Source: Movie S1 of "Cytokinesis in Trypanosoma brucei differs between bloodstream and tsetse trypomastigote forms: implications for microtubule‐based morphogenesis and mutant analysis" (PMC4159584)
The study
The authors compare cell shape changes and cytokinesis in two proliferating life cycle forms of this flagellated parasite, the procyclic (tsetse fly) form and the mammalian bloodstream form, using electron microscopy, fluorescence markers and live imaging. Cell shape is set by a microtubule array beneath the plasma membrane.

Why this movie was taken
It is part of the live imaging of late division. It shows live cultured Lister 427 cells without a fluorescent marker, in transmitted light, grey scale, single panel. The frames look like phase contrast, although the paper calls related stills DIC. The form is not stated for this file; procyclic is likely but unsure. Procyclic cells were kept at 28°C and bloodstream cells at 37°C on a heated stage. No treatment is mentioned. Frame interval, total duration and scale are not given, and no clock or scale bar is visible in the frames supplied.

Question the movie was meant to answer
How do the two daughter cells behave late in division, and what do the shapes of their ends look like over time?

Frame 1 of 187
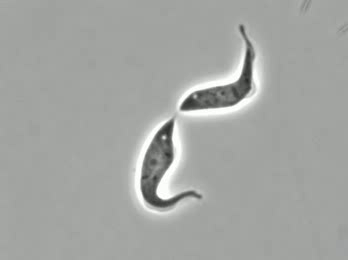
Two daughter trypanosomes have almost finished dividing and remain attached, or very nearly so, at their posterior tips, while their slender anterior ends, where the flagella lead, point away from each other. In *T. brucei*, other work shows that the furrow starts at the anterior and cuts lengthwise between the old and new flagella without an actomyosin ring, so the posterior ends part last. The microtubule corset beneath the membrane persists through division, and only one posterior has to be made new: in procyclic cells the old-flagellum daughter gets a newly formed, pointed one, joined to its sister by a thin cytoplasmic bridge, while the new-flagellum daughter keeps the existing, rounder end (PMC9117871, PMC6771564).

Each daughter already looks like a complete cell: a paler area with a dark central spot is probably the nucleus with its nucleolus, clearest in the lower cell, and the bright spot nearer the posterior is probably the flagellar pocket or associated vacuole. Nuclear division and most of furrowing therefore seem to be over. The strongly bent bodies fit the beating of flagella attached along them, which may pull on the junction.

The lower daughter's posterior draws out into a fine point toward its sister, whereas the upper one's ends in a broader wedge, so the lower is probably the old-flagellum daughter, if the procyclic pattern applies. A faint thread seems to span the gap, although the phase halo hides whether cytoplasm is still continuous. The movie asks how this last link behaves and how the two ends are shaped as it resolves.

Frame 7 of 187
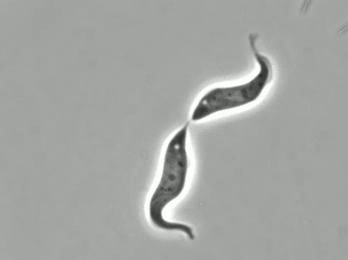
The daughters are still joined at their posterior tips, and the join now looks like a real mechanical link: the two cells swing from a sharp angle to nearly in line and partly back, yet their tips stay together and the pair shifts as a unit. Each flagellum bends its own cell's anterior, curling, straightening and recurving it without obvious synchrony, so the two motility systems seem independent while opposing each other across the link.

The upper daughter also appears to roll about its long axis, because its bright posterior spot moves from one flank to the other and back while its sister's hardly shifts. The link is therefore probably thin and flexible enough to act as a swivel, perhaps with few continuous corset microtubules, though phase contrast cannot show this.

The upper posterior looks more conical in some orientations, so the broad wedge noted earlier partly depends on viewing angle. The lower one stays drawn into a fine point, and abscission has not visibly occurred.

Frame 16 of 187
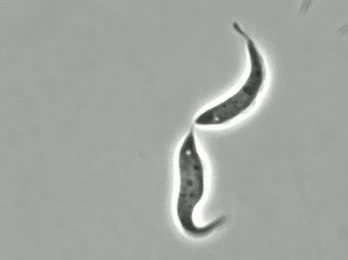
The daughters are still tethered, and the link acts as a flexible hinge between two stiffer bodies. They pass from nearly in line to a sharp kink by the current frame, with the sharpest change of angle at the join while each posterior keeps its taper. That fits intact microtubule corsets in both cells and little bending resistance in the bridge, although the microtubules themselves are not visible here.

The upper daughter keeps rolling: its bright posterior spot changes flank repeatedly, while its sister's stays near the midline. Frames this far apart cannot separate rocking from full turns, so the swivel remains a guess; full turns would twist the bridge or require it to slip.

The thread continues from the lower daughter's fine point and meets a blunter upper tip, so the asymmetry persists through several orientations. Its visibility varies, but the gap does not widen steadily. Flagellar beating is thus moving the cells without visibly breaking the connection; final separation may also need local membrane or cytoskeletal remodelling.

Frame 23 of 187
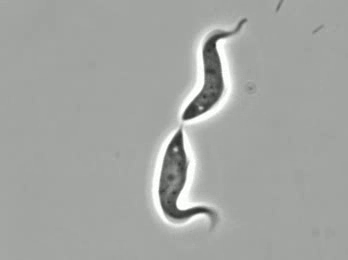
The daughters remain tethered, and the upper cell goes through another roll, with its bright posterior spot crossing to the opposite flank and then returning by the current frame. Its oblique posterior wedge appears nearly mirror-reversed when the spot crosses, and passes through a more conical profile. This suggests a stiff, asymmetric end seen from different sides, rather than a tip being reshaped. In the previous frame a thin line, probably the flagellum, lies along the spot's flank, which supports placing that spot at or near the flagellar pocket. The return still does not distinguish rocking from a full turn.

Both anterior ends swing widely and recurve while the lower posterior keeps its fine point. Midway the gap between the tips widens slightly, then closes again. The thread may be stretching and recoiling elastically, or the pair may be tilting, so this is not clear progress toward abscission. The remaining bridge tolerates repeated flagellar pulling and bending.

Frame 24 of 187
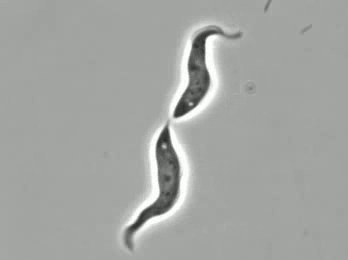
The lower daughter's flagellum has swung its anterior from one side of the cell to the other in a single frame. The body behind it now curves the opposite way, while the cone nearest the link keeps its shape. That fits a corset flexible enough to follow the flagellum anteriorly, but with the posterior stiffer or simply far from the largest bends. The upper daughter mainly re-curls its anterior tip; its bright spot stays on the same flank, so it shows no new roll.

The link takes this swing without the gap clearly lengthening. The lower cell's pale, thread-like tip now points slightly beside the blunter upper tip, probably because a flexible bridge meets that end obliquely; the halo hides the contact, so I would not call it separation.

Debris has been drifting since frame 22 and here moves almost as far as the pair, so most of the present shared displacement is stage movement or flow, not swimming. Up to about frame 21 the same debris stayed still, so the joint shift seen at frame 7 was real movement of the linked pair.

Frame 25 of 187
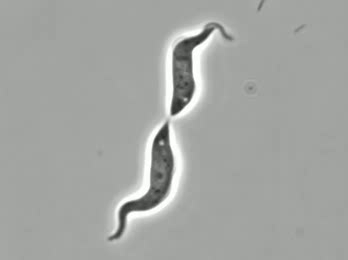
The daughters remain tethered, and the upper cell swings about the link, bringing its posterior nearly in line with its sister's. The lower cell's fine tip, which pointed beside the upper wedge, now points almost straight at it, with about the same gap. This supports the oblique flexible bridge suggested last time over separation. Both tips also shift the same way relative to the drifting debris, which is somewhat better evidence of a joint, though the halo still hides whether cytoplasm is continuous.

In each daughter, the main anterior bend now lies nearer the posterior, and a new opposite curve has formed near the tip. This fits the tip-to-base flagellar waves known in *T. brucei*, although one unspecified interval cannot prove the direction. The upper cell folds sharply, with a faint line, probably the flagellum, along the outside of the bend. Its bright spot stays on the same flank, so this looks like pivoting and bending rather than a new roll.

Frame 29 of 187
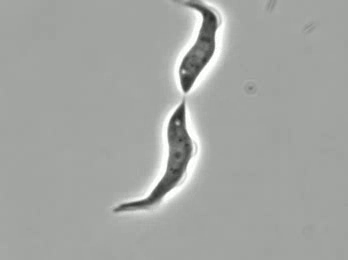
The daughters remain tethered, and the upper one now seems to tow its sister. Both posterior tips and the lower nucleus travel well beyond the drifting debris, toward the upper cell's anterior, so the lower cell moves posterior-first. Trypanosomes normally swim flagellum-first, so this is the best evidence yet of a load-bearing link, although a reversed beat in the lower flagellum could also push.

The upper cell flips early: its bright spot crosses flanks within one interval, then stays there. Flagellar loops appear beside the spot just as it crosses, strengthening its placement near the pocket. The wedge mirrors, then looks conical, again suggesting a changed view of a stiff end. The lower spot barely moves, so the bridge must twist or swivel.

The lower anterior straightens and holds a gentle arc, while small flagellar loops persist along its convex side. As the cells align, the gap returns to the length it has had in most frames so far and a faint thread still spans it, so the link carries this movement without visibly stretching.

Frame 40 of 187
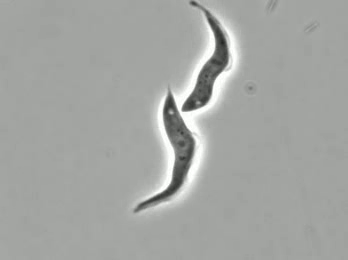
The link has let go of the upper daughter, so abscission most likely happens in this interval, between frames 34 and 35. The upper cell's bright spot first crosses flanks as its wedge mirrors; the gap between the tips then shrinks to less than half its usual length by frame 34. One frame later the lower cell's hair-like point stands free beyond its sister's tip, with no thread between them, and the upper tip lies beside the lower cell's flank. The hair stays on the lower cell and none shows on the upper one, so the bridge probably separated at or near the upper tip, leaving its remnant behind. The halo could still hide a side attachment or adhesion.

The connection therefore fails while slack, not under visible stretch. Some local event, such as membrane scission or a final weakening of the bridge, may already have finished before flagellar movement slid the ends apart; the movie does not show which.

Against stationary debris, the lower cell creeps posterior-first mainly before the slip, while the upper posterior moves toward it. A slack link cannot tow, so this weakens my towing explanation at frame 29; a reversed flagellar beat or recoil of the link is now a stronger possibility.

The lower point stays needle-fine and the upper end wedge-shaped without tension along their common axis, so their corsets probably maintain these different shapes.

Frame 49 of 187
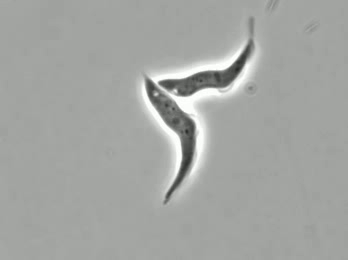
The daughters fold together although their tip link is gone: the upper cell pivots about its posterior, and both posterior ends now lie almost side by side, pointing the same way. Against stationary debris, both ends travel posterior-first. Early on, the lower cell's point swings away until the tips are more than twice as far apart as the link ever spanned, with no thread between them; the upper tip then catches up, sliding along its sister's flank to sit nearer that point than before.

The intact link held the tips at a nearly constant, shorter distance, so a short tether cannot explain this excursion and the abscission proposed at frame 40 gains support. The sliding also argues against a fixed attachment on the flank. Crowding, weak adhesion and flagellar pushing could bring the tips together again. The lower cell's faint hair points outward past its sister, as a free bridge remnant would.

The upper cell's bright spot stays on the same flank, without a new roll, while flagellar loops and sharp body bends shift along it. The posteriors hardly deform as the cells fold, consistent with stiff, already closed corsets.

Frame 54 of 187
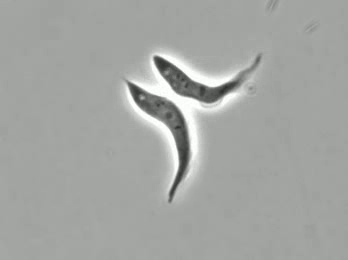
The daughters' posterior ends are now swinging apart, as expected of cells whose bridge is already lost. The lower cell's posterior bends outward first; the upper cell's then tips sharply away in the last interval. The distance between the tips at least doubles, and no thread crosses the widened gap. The lower cell's fine hair still points away from its sister, so it is probably a drawn-out posterior tip or bridge remnant rather than a taut link. The two bodies still lie close together farther forward and neither has swum off, so weak adhesion between the flanks remains possible.

Flagellar bending probably levers the ends apart: the upper cell changes curvature while its anterior sweeps round and a flagellar loop persists on its convex side. Its bright spot moves from the flank toward the midline, suggesting a partial roll, and its posterior again looks like a blunt cone. The lower end stays needle-fine, so the asymmetry between sisters outlasts their close contact.

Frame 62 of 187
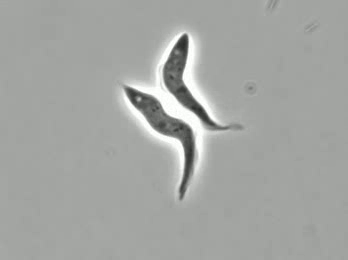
The daughters' posterior ends have swung far apart, consistent with completed abscission, although the cells have not swum off. The upper cell pivots as its anterior sweeps toward its sister, and its posterior tips away in steps while the lower tip barely moves against stationary debris. The tips now lie more than half a body length apart, with no thread between them, several times the span of the former link.

The bodies stay close along their flanks, but the region of nearest approach shifts along the upper cell, so sliding adhesion or simple proximity fits better than a fixed attachment.

The upper cell's flagellar loops appear first anteriorly, then near mid-body, then closer to its bright spot, consistent with tip-to-base beating that probably drives the pivot. The lower cell kinks even around its nucleus, so its corset is flexible there, while the posteriors remain needle-fine and bluntly conical without tension.

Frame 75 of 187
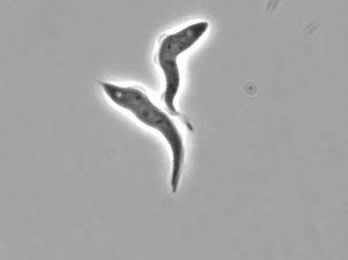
The daughters keep drawing their posterior ends apart, which strengthens the case for completed abscission. The tips are now nearly one end-to-end cell length apart, with no thread between them. Against stationary debris, both tips move outward, posterior-first, in different directions, so flow cannot explain it. The lower cell makes most of its advance early; the upper cell later folds sharply at mid-body, swinging its posterior outward.

The cells still have not swum off. The region nearest the sister's flank shifts to the upper cell's anterior, again favouring sliding or weak adhesion over a fixed bond. Flagellar loops persist along the upper cell's convex side and appear on the lower cell's flank facing its sister, where a brief anterior kink forms and relaxes. Tip-to-base waves normally pull trypanosomes flagellum-first, so reversed beating or the cells pushing off each other may contribute, and my frame 62 account of the drive is incomplete.

The needle-like and blunt conical posteriors still persist, consistent with stable corsets rather than shapes held by a bridge.

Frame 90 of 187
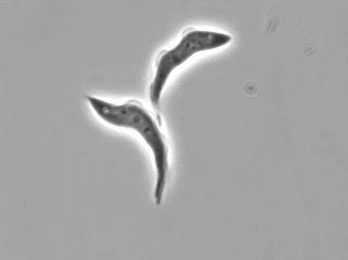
The daughters remain separated at their posteriors, and the upper cell is now backing away along its sister's flank. The tips grow about a quarter farther apart with no thread between them, mostly because the upper cell relaxes its sharp fold into a gentle curve and its anterior withdraws. That anterior still lies against the sister, so proximity or weak sliding adhesion outlasts the posterior link.

Flagellar loops persist on the upper cell's outer side, one reaching close to its bright spot by the end. The slender anterior alternates between bead-like and thread-like, probably because its thin free flagellum twists through focus as it beats rather than changing structure. The needle and blunt posterior are unchanged, as stable corsets would predict.

After frame 86 both cells shift together with the streaky debris, a stage movement or flow that leaves the widening between them unaffected. Until then that debris had stayed put since before frame 40, so the posterior-first movements reported earlier belong to the cells.

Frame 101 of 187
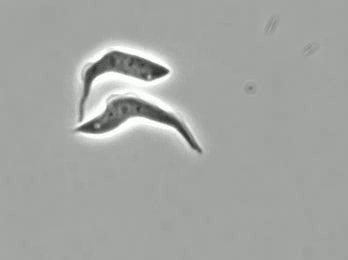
The daughters now behave as two independent cells, and the upper one stops backing away and advances flagellum-first past its sister. Its anterior tip leaves the sister's flank, curls back into a hook, straightens pointing outward, then sweeps down to lie beside the sister's posterior point. Such free movement rules out a fixed bond at that tip and weakens the sliding-adhesion idea at frame 90. Repeated touching between crowded, beating cells is enough, although the halos still hide brief sticking.

The upper posterior follows its anterior while the streaky debris stays almost still, as expected if tip-to-base flagellar waves pull the cell. The posterior tips come about a quarter closer, but only because the cells pass each other; no thread appears.

Late on, the upper cell rolls: its bright spot switches flanks and its wedge mirrors, so rolling needs no bridge. The lower cell mainly pivots as its anterior S-bend relaxes, while flagellar loops persist on the facing flank. Its needle-like posterior still contrasts with the upper wedge, supporting stable corset shapes.

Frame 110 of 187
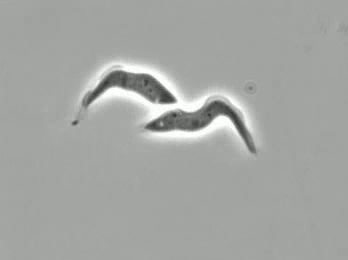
The upper daughter swims flagellum-first past its sister, bringing the two posteriors close again without reconnecting. It advances about a third of its end-to-end length by frame 105 while the streaky debris stays still. Both cells and debris then drift together, but the upper cell keeps gaining on the debris toward its own anterior. The lower cell makes no such progress: its nucleus and posterior tip keep pace with the debris, so it beats and bends in place while its sister does the passing. The tip distance falls to a little over a third, with no thread visible and the lower cell's fine point directed away from its sister. Renewed closeness therefore fits a free cell passing a nearly stationary one.

The upper cell's bright spot crosses flanks, then returns as its body curvature reverses twice, consistent with rolling coupled to flagellar bending. At its anterior, a pale stretch behind a dark tip is probably the thin free flagellum beyond the cell body, partly twisted or out of focus, not breakage. The lower cell forms, relaxes and re-forms an anterior bend, with its flagellum looping along the outside. Both posterior shapes persist, supporting stable corsets.

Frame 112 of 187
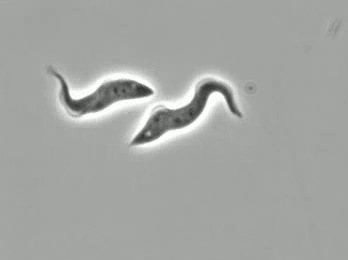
The separated daughters continue independently: each flagellum reshapes and turns its own cell, and their posterior tips move about 40% farther apart with no thread between them. The upper cell's anterior swings to its opposite side in the first interval, forms a hook, then eases into an S-shape. Its bright posterior spot crosses flanks and dims, its wedge becomes conical, and its flagellar loop appears on the other side, so this is probably another roll coupled to bending. The posterior also advances flagellum-first beyond the small debris drift.

The upper anterior is now continuous and evenly dark, supporting twist or defocus rather than breakage behind the pale stretch at frame 110.

The lower cell instead pivots, its ends swinging opposite ways, while its body shifts slightly posterior-first early on. A flagellar loop and bulge appear nearer its posterior while the anterior bend persists, suggesting bending along much of the attached flagellum. Its posterior stays finely pointed, though the hair is less distinct, perhaps through tilt.

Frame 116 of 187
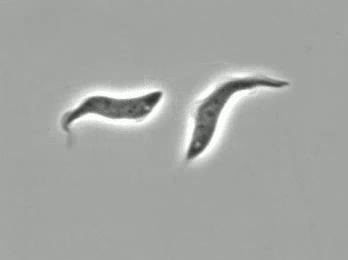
The upper daughter rolls again while the lower one uncurls, and the posterior tips show no reconnection. In the upper cell, the roll and bend reversal coincide: its bright posterior spot sits on the flank away from the lower cell, then crosses within one interval as the anterior flips to the opposite side, leaving its wedge mirrored. A flagellar loop appears near the anterior bend, then at mid-body and finally beside the spot, matching tip-to-base beating. The pale thread beyond its hooked anterior is probably the flagellum's free end, or a defocused tip.

The lower cell pivots as its anterior bend opens into a shallow arc, with flagellar loops on the flank facing its sister. Its fine posterior hair reappears, supporting tilt rather than loss at frame 112.

The tips separate by about 40%, then partly close to a net gain near 25%. Both cells finally shift together by a similar amount, so that last displacement is probably stage movement or flow, not swimming.

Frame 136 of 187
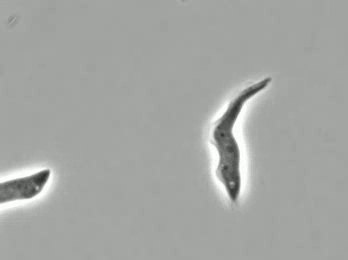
The upper daughter now swims off flagellum-first, and this independent departure confirms that the cells have separated. An early jump is largely stage movement or flow, but afterwards the streaky debris hardly moves while this cell travels about one body length and its anterior leaves the field. The posterior tips end roughly two and a half times farther apart, with no thread between them. The bright spot repeatedly changes flank as the body bend reverses, so rolling probably accompanies its forward swimming. Its anterior, no longer blurred, tapers into a thin, curling flagellar end, supporting that reading at frame 116.

The lower daughter bends more than it progresses. Its nucleus drifts slowly posterior-first as flagellar loops appear nearer the posterior and a mid-body kink forms. Tip-to-base waves should pull it forward, so reversed beats between frames, which free *T. brucei* cells are known to make (PMC3499580), or surface drag may contribute.

Its fine point and the sister's oblique wedge persist after separation, so neither needs bridge tension.

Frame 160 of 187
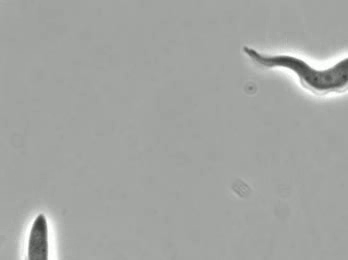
The daughters now live as two separate motile cells, with posterior tips already about 60% farther apart by frame 148 and no thread between them. The upper one turns sharply away and swims flagellum-first. Twice, around frames 139–141 and 149–151, both cells jump together in much the same direction, so those shifts are mainly stage movement. After the second, the debris holds still while this cell advances roughly two-thirds of a body length.

Its posterior shows as an oblique wedge with a flank spot, then a cone, and finally a nearly symmetrical bullet with no visible spot. Rolling of one stiff, asymmetric end explains this better than remodelling. Its anterior briefly narrows to a pale stretch behind a dark tip, as at frame 110, probably its thin free flagellum seen through a twist or slightly out of focus.

The lower cell pivots and creeps posterior-first, then its anterior swings round into an S. Flagellar loops along its convex side show active beating, so reversed waves remain possible but unproven. Its posterior stays sharply pointed until it leaves view.

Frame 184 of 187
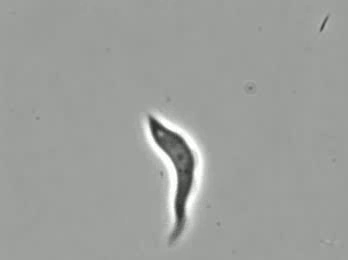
The remaining (lower) daughter keeps beating but hardly travels, while its sister has left view, so nothing holds the two together any more. Its early sweep across the field is mostly stage movement or flow, because debris shifts in much the same direction. Once new debris appears and stays still, its nucleus creeps posterior-first by about a fifth of the cell's end-to-end length.

The anterior bend deepens into an S, then relaxes and reverses, with flagellar loops on the convex side near the nucleus and farther forward. The attached flagellum is therefore still bending the corset, and reversed waves remain a possible but unproven cause of the backing. The anterior end finally blurs as background specks sharpen, probably through refocusing or tilt.

The posterior keeps its taper, but its oblique outline mirrors and the terminal hair is no longer distinct. This probably reflects rolling of a stiff end, though loss of a bridge remnant is possible. The needle-versus-wedge contrast I treated as fixed between sisters therefore depends partly on viewing angle.

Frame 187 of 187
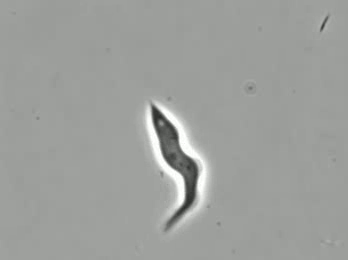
The remaining daughter keeps beating and reshaping itself, but its displacement is now mostly bending. Against still debris, its posterior tip moves outward by about a tenth of the cell's end-to-end length, fastest at first. Its nucleus mainly shifts sideways, and the anterior end draws in as the body folds, so this adds little support for sustained posterior-first swimming.

The anterior straightens into a smooth arc in one interval; the body then forms shorter, opposite bends around the nucleus, with flagellar loops along the same flank. The loops can be matched between frames in either direction, so reversed beating stays unproven.

The anterior tip sharpens and then fades while the debris looks unchanged, so tilt explains the blur at frame 184 better than refocusing. The posterior goes from an oblique outline to a straighter, sharply pointed cone without visible rebuilding. Its closed, tapered end persists long after the sister left, consistent with a self-supporting corset, although the movie does not resolve abscission or any bridge remnant.

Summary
Two *T. brucei* daughters, apparently past nuclear division and most of furrowing, begin joined at their posterior tips. Each has its own attached flagellum, whose beating bends a flexible anterior. The posterior changes shape little, probably because the subpellicular microtubule corset stiffens and closes it. From frames 1 to 29 the bodies swing and the upper cell rolls, yet the tips stay a nearly constant distance apart, apart from a brief widening at frames 20–21, so the link behaves as a thin hinge and probably a swivel. From frame 30 the tips draw together; between frames 34 and 35 they slip past each other and the lower cell's hair-like point stands free beyond its sister's tip, so abscission had most likely occurred by then. By frame 43 the tips are more than twice as far apart as the link ever spanned, and by frame 62 more than half a body length. The cells linger close together, then the upper one swims past its sister around frames 101–110, leaves flagellum-first by frame 136, and so confirms separation. The lower one keeps beating to frame 187, with little net travel and some posterior-first creep. Flagellar forces could help part the cells, but the movie does not show what cuts the bridge. The interval is unknown, so these are frame numbers, not durations.

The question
Partly answered. Late in division the daughters remain motile, hinge and roll about a posterior link (frames 1–34), then disengage, stay close and finally move independently (frames 35–136). The visible link is lost between frames 34 and 35, although the halo hides cytoplasmic continuity, which could have ended earlier. The lower cell's posterior is a fine point with a hair-like tip (clear at frames 35 and 62); the upper cell's is a blunter wedge or cone (frames 25, 62 and 112). Both stay tapered after separation, so neither shape needs bridge tension. Rolling changes their apparent outline, and the lower hair becomes indistinct late, so the contrast is partly view-dependent. One unlabelled pair cannot compare life cycle forms.

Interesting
First, the daughters' posteriors differ before and after separation. In procyclic cells the old-flagellum daughter has a newly made pointed end and the new-flagellum daughter keeps a rounder one, with a shorter body and a longer free flagellum (PMC6771564); the thin bridge runs from the old-flagellum daughter's tip (PMC9117871). Here the needle-ended lower cell is the larger and tapers evenly in front, while the blunt upper cell is smaller and trails a thin free flagellum, so they are probably the old- and new-flagellum daughters. I am fairly sure of the differences, moderately sure of the identities. Labelled flagella and newly made tubulin in many pairs of both forms would test this.

Second, the upper cell rolls repeatedly while its tethered sister barely does, so the bridge may swivel or tolerate twist, and it lets go after its gap has closed to less than half rather than under visible stretch, leaving its hair on the lower cell. The uneven rolling and the slack release are fairly secure; the swivel and the moment of membrane scission are not. High-speed three-dimensional imaging with membrane and tubulin markers, plus photobleaching across the bridge, would test this.

Third, after separation the upper daughter swims flagellum-first while the lower creeps posterior-first. *T. brucei* can reverse its beat and back up (PMC3499580), but unequal flagellar maturity or surface drag could also explain this; my confidence is low. High-speed imaging of labelled flagella in many pairs, on low-adhesion surfaces, would distinguish them.

